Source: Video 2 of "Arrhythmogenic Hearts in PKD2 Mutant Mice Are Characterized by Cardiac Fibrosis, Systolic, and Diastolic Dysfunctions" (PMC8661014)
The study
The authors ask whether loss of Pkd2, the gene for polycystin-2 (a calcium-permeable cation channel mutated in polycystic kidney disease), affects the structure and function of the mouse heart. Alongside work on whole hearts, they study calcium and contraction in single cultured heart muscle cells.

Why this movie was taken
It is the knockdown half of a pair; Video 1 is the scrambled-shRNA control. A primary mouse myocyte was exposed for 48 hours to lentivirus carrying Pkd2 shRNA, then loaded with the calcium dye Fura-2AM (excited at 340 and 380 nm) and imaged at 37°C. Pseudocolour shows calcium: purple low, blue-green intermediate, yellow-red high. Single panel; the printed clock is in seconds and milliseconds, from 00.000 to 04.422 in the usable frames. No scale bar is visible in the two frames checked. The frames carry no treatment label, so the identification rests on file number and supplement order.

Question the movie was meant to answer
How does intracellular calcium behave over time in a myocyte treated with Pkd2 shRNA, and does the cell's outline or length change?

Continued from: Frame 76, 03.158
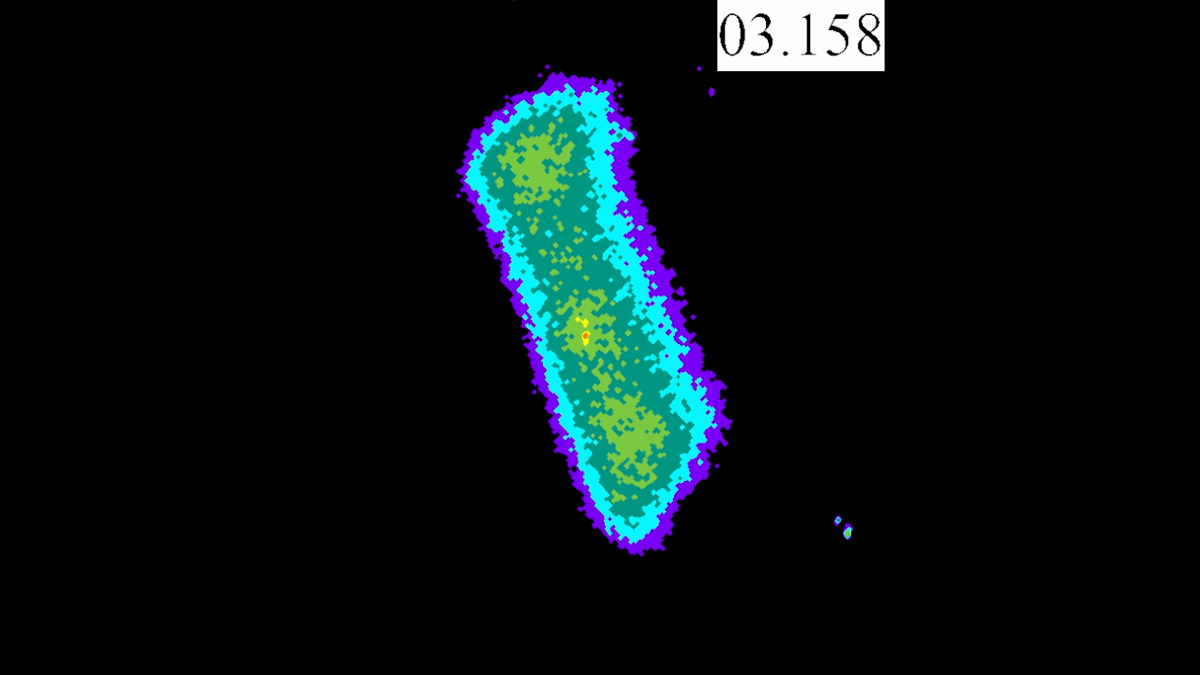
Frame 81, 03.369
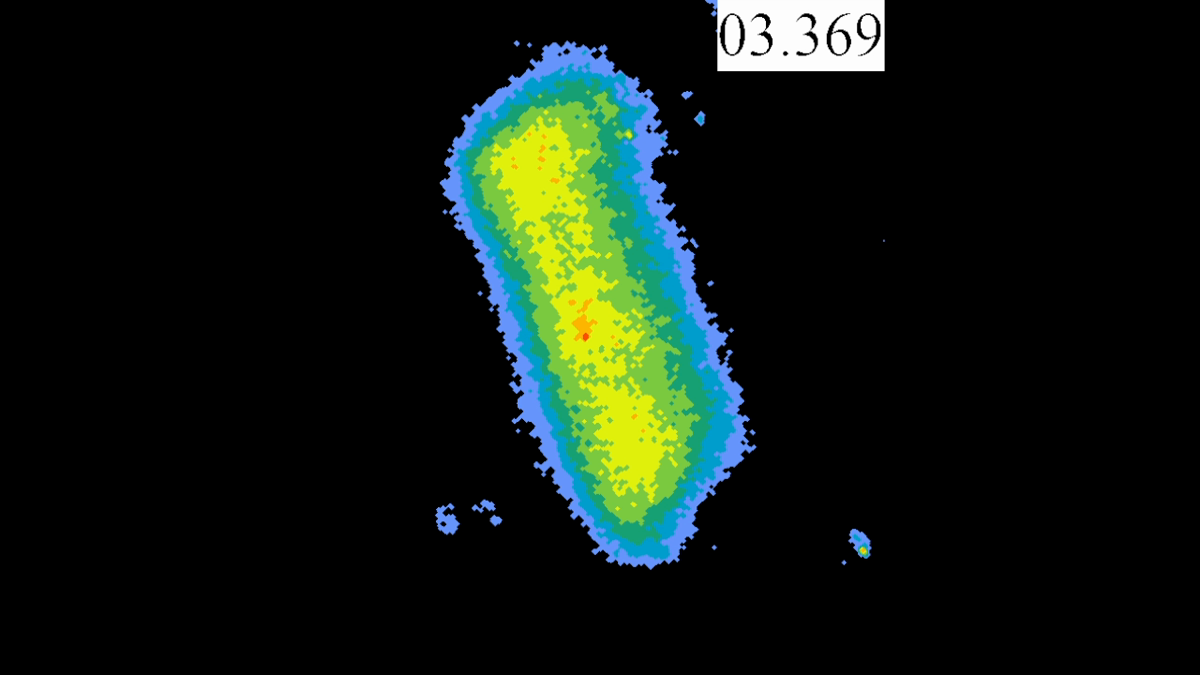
The myocyte's second calcium transient is still building: SR release and influx appear to be outpacing SERCA and the sodium-calcium exchanger. Intermediate readings along the core give way to a nearly continuous high band within 210 ms. Both ends and mid-cell, already highest at 03.158, rise together with no front crossing, which again favours cell-wide release.

The stepwise climb repeats the first transient, so a chance extra beat between frames is now a less likely cause. A slow release process, a repeated burst or time-averaging of the ratio would fit. The high range arrives one frame sooner this time, but sampling phase and changing colour steps could explain that.

More specks outside the cell cross threshold, so background probably inflates the rise. The mid-cell spot stays fixed and the core regions barely move while the rim widens all round, so clear shortening is still absent despite the apparent calcium rise.

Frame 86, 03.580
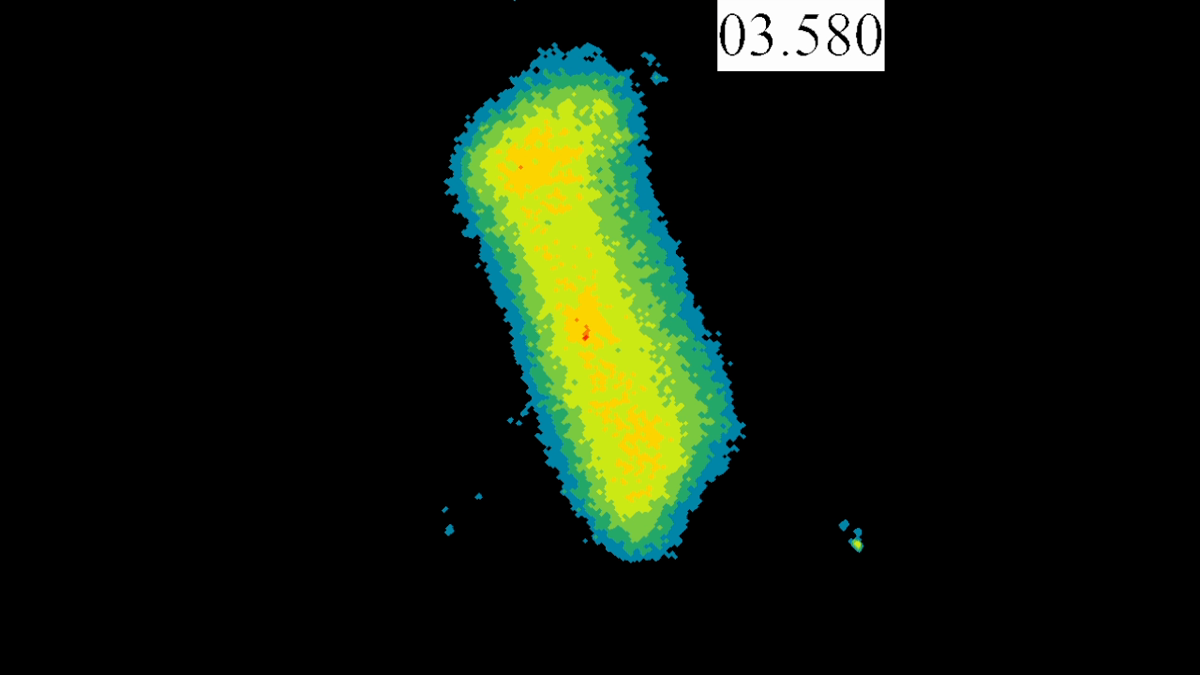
The myocyte's calcium is holding near its peak about 420 ms after this transient was first seen, so SR release and influx still roughly match removal by SERCA and the sodium-calcium exchanger. The high band reads higher, with the highest readings near both ends and at mid-cell, and no travelling front. But the brightest steps cover about half as much of the core as at 03.369, the outermost rim recedes and the dimmest displayed level has moved up to intermediate. The overall reading therefore says rising and the internal pattern says starting to fall, so the peak lies somewhere in this interval. A display-scale shift could explain the higher readings, as at the same stage of the first transient.

The first transient also showed its highest readings about 420 ms after it appeared, so the slow, rounded top repeats in this recording. It is not special to Pkd2 knockdown: the scrambled-shRNA cell in the companion recording takes about 0.8 s from its first raised reading to its peak.

The mid-cell spot and both ends stay nearly in place. The narrower outline is probably dim edges dropping out, so contraction is still not evident near peak calcium.

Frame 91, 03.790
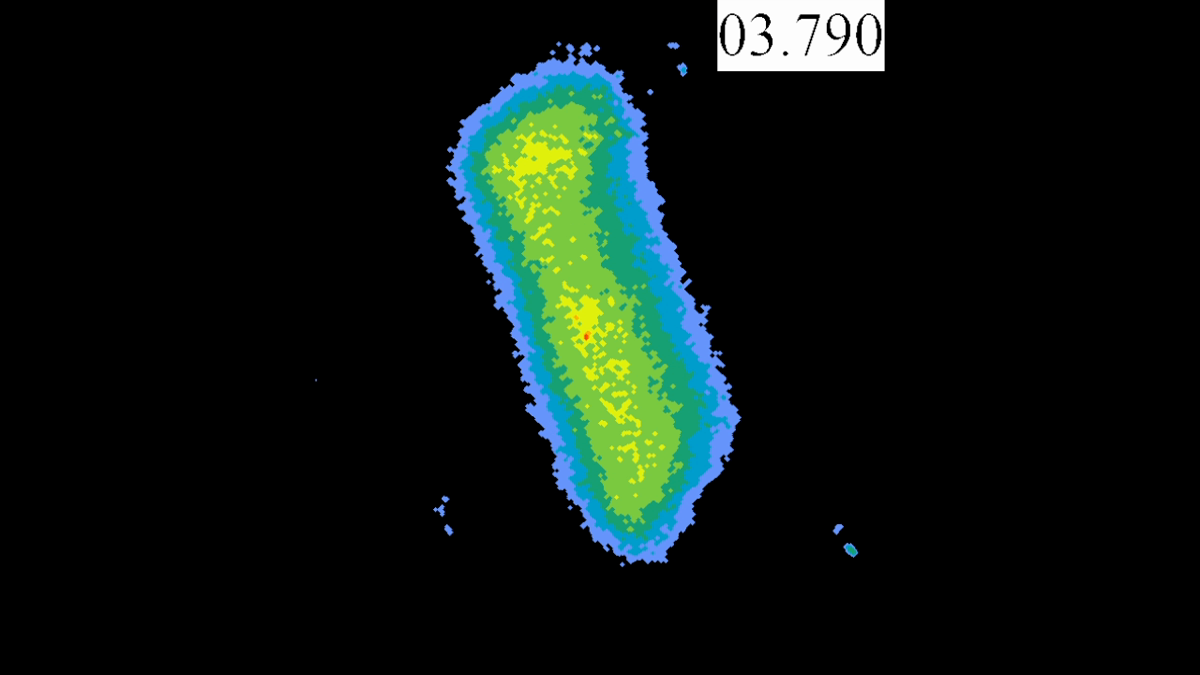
The myocyte has begun clearing its second calcium load, so removal by SERCA and the sodium-calcium exchanger now exceeds release and influx. Most of the core drops from high to upper-intermediate readings and the margin falls to low, along the whole length with no receding front. The high area is less than a third of what it was at 03.369, so the decline over these two intervals is well supported. High readings persist as patches near the upper end and mid-cell, the regions that were already highest.

The cell is farther into its decline about 630 ms after this transient was first seen than it was at 01.263 in the first, when the high area was still large. A later sampling phase or a slightly shorter transient would explain that. The overall shape still repeats, which disfavours chance extra beats and fits a stereotyped slow release, a repeated burst or time-averaging. Specks outside the cell shrink or step down, so display or background may exaggerate the fall.

The mid-cell spot stays high and fixed, but it is probably too small to be a whole nucleus, so uneven dye or a small organelle-rich site seems likelier than I suggested earlier. Core landmarks barely move, so neither shortening nor relaxation is evident.

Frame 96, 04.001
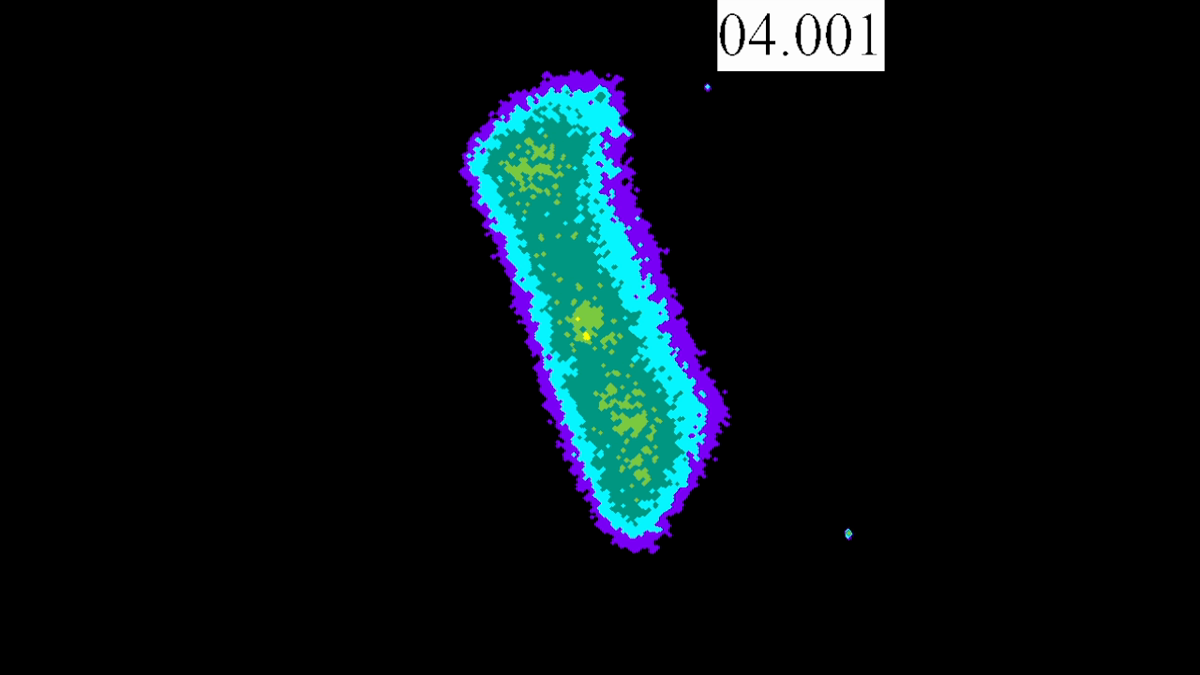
The myocyte is still clearing its second calcium load, with removal by SERCA and the sodium-calcium exchanger outpacing release and influx. Most of the core falls from upper-intermediate to intermediate and the margin falls to the lowest readings, all along the cell with no receding front. Calcium remains above rest about 840 ms after this transient was first seen. The first transient was also falling at this point, at 01.474, but its upper-intermediate area was more than three times larger, so this one is somewhat farther along. Weak uptake or lingering release could make the fall slow, but neither points to Pkd2 loss, since the scrambled-shRNA cell in the companion recording stays raised for longer.

Upper-intermediate readings persist near both ends and in a rounded mid-cell patch around the fixed spot. My last note considered only the spot; the patch is a more plausible size for a nucleus, where calcium often falls late, though uneven dye remains possible.

Specks outside the cell fade and the outline recedes on all sides while core landmarks hold position, so display or background probably exaggerates the fall, and no length change is evident.

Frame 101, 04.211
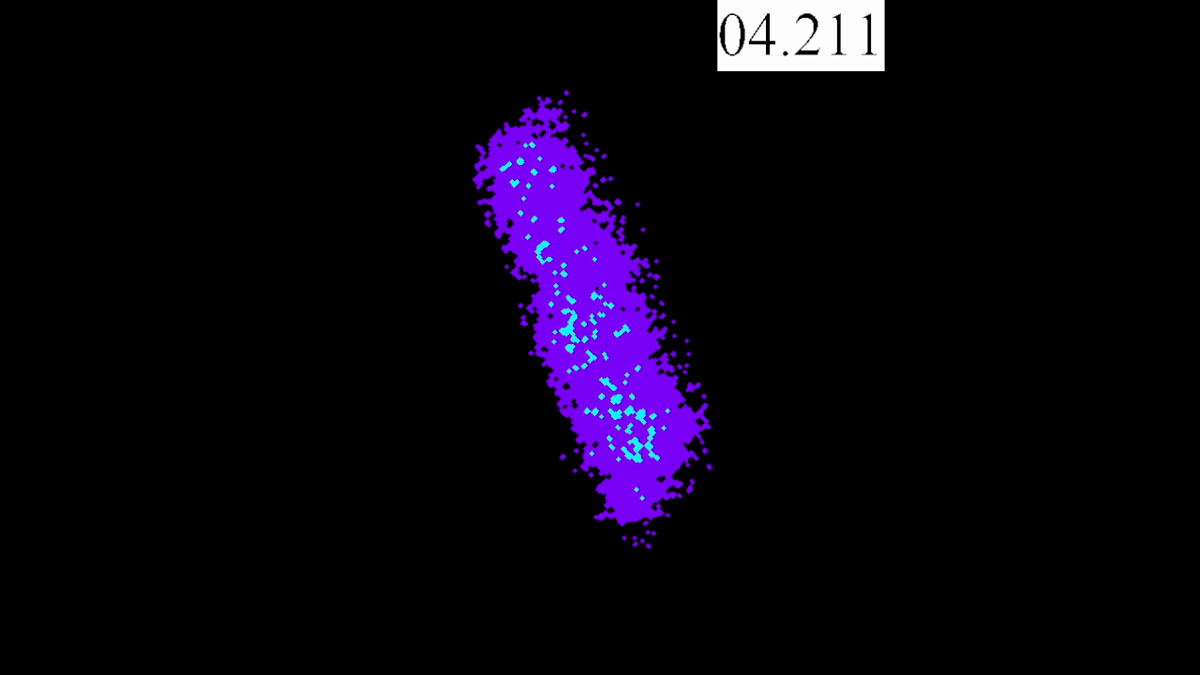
The myocyte has finished clearing its second calcium load and is back near diastole, presumably through SERCA refilling the SR and the sodium-calcium exchanger exporting the rest. Within 210 ms nearly the whole core falls from intermediate to low, with no receding front and only scattered intermediate points left.

Both transients return to low 1.05 s after first being seen, each with a slow start to the decline that ends abruptly. That shape is again unlike simple pump-driven decay, so release or influx that persists and then stops, a repeated burst, or time-averaging remains more likely than slow uptake alone. Specks away from the cell also vanish both times, so a display or background shift may steepen the drop.

The rounded mid-cell patch falls with its surroundings, weakening my suggestion of a late-clearing nucleus. The outline recedes on every side, as dim edges would, so neither shortening nor relaxation is evident.

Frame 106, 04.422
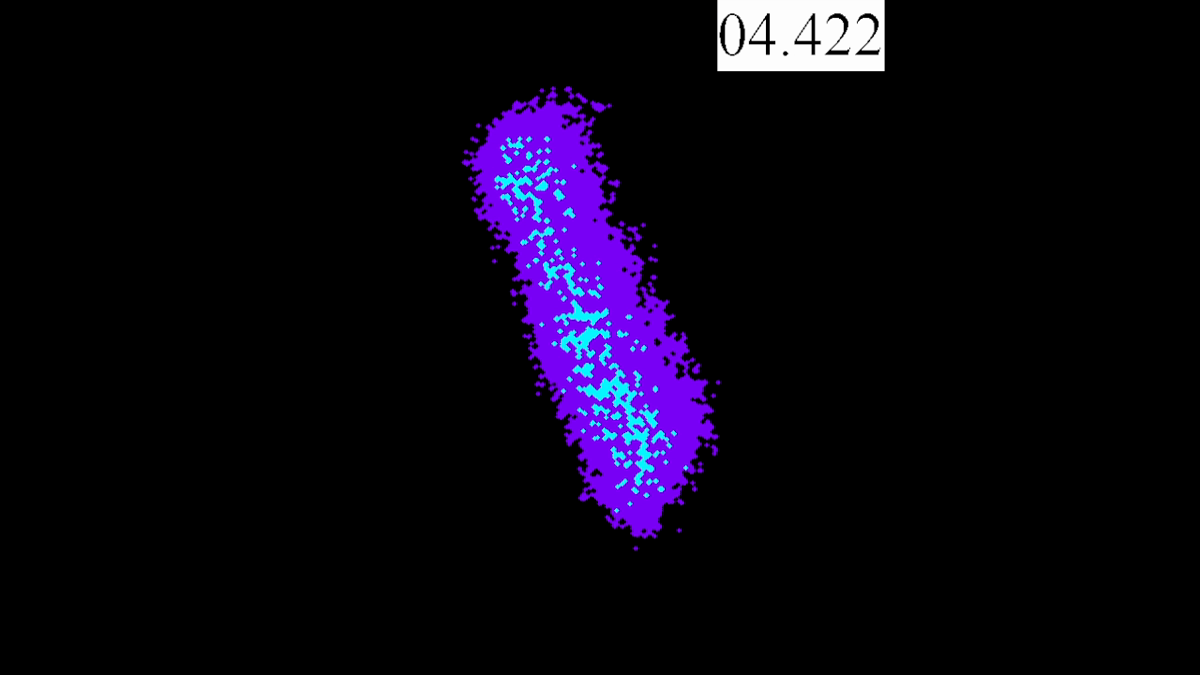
The myocyte is back in diastole, with SERCA and the sodium-calcium exchanger presumably balancing SR leak and surface entry. Intermediate patches thicken along the core within 210 ms, but most of the cell stays low and nothing reaches the upper range. The same thickening came and went during the earlier rest, so I read it as flicker. A small late release cannot be excluded with no later frame, though a third beat would be early at the previous spacing of about 2.5 s.

The patches are densest from mid-cell toward the tapered end, so the noise probably crosses threshold where dye signal or resting calcium is slightly higher. The outline fills modestly while the ends stay within their ragged margin, so no length change is evident.

Across the recording, this Pkd2-shRNA cell makes two similar whole-cell transients, each returning to low, without clear shortening. Calcium stayed raised through five successive frames each time, so a contraction that followed it should have been caught; a brief twitch between frames or a change of less than about 3% could still be missed. The slow course is not evidence of Pkd2 loss, because the scrambled-shRNA cell is slower still; transient size cannot be compared from these displays.

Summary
In a heart muscle cell, depolarisation opens L-type calcium channels, and the influx triggers ryanodine receptors to release calcium from the SR. Calcium then activates the myofilaments until SERCA and the sodium-calcium exchanger remove it. Polycystin-2 could influence SR calcium handling, but the movie shows only the resulting cytosolic signal.

This myocyte rested at low calcium until at least 00.421. The whole cell had risen by 00.631, stayed near its peak from 00.842 to 01.263, was clearly falling by 01.474 and was low again by 01.684. It stayed low through 02.948, then repeated the sequence: up at 03.158, near peak at 03.369 to 03.580, falling by 03.790, low by 04.211 and still mostly low at 04.422. No wavefront crossed it in either event, which favours near-synchronous release, probably triggered by an action potential, although 210 ms sampling could miss a fast wave. The return to low twice shows that calcium removal still works, and the second transient implies a releasable store. Core landmarks barely moved.

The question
The movie answers partly. After presumed Pkd2 knockdown, calcium rises and falls twice across the whole cell, about 2.5 s apart, with each transient lasting between about 0.84 and 1.26 s. The sequence is clear but its size is not, because colour steps change and specks outside the cell brighten too. The displayed outline enlarges when calcium is high, the opposite of shortening, probably as dim edges cross threshold; landmarks inside the cell keep their spacing to within about 2% through both transients. No sustained contraction is evident, but a change below about 3% or a brief twitch between frames cannot be excluded.

The scrambled-shRNA companion recording, sampled about as often, also shows two whole-cell transients. They climb for about 0.8 s after first being seen, stay raised for about 1.6 to 2.0 s and come about 7.9 s apart. The slow course is therefore not special to knockdown; this Pkd2-shRNA cell's transients are shorter and more frequent. With one cell each, separate colour scales and no knockdown measure, that difference cannot be assigned to Pkd2 loss.

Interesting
1. Both transients rise abruptly, stay near peak for about 200 to 400 ms, then fall slowly at first before dropping sharply. That could mean prolonged release or influx, or repeated firing, rather than slow uptake alone. I am confident that the pattern repeats, much less that it is biological, since display shifts or averaging could shape it. Fast confocal line scans with membrane-voltage recording, in knockdown and control cells, would test this.

2. Calcium rises without evident shortening. Firm attachment, changes after culture, or Fura-2 itself could uncouple them, since this dye buffers calcium enough to interfere with contraction (PMC5136558). Weak myofilament response is another guess: Pkd2+/- mouse myocytes have been reported to release more calcium without contracting more, through desensitised myofilaments (PMC4833351). Sarcomere length from transmitted light, recorded alongside raw Fura-2 ratios, would tell.

3. A small mid-cell spot reads highest at the same place in both transients. Its position is certain; its identity is not. It could be an organelle-rich site, part of a nuclear region or uneven dye. Nuclear and mitochondrial stains, plus the separate 340 and 380 nm images, would distinguish these.

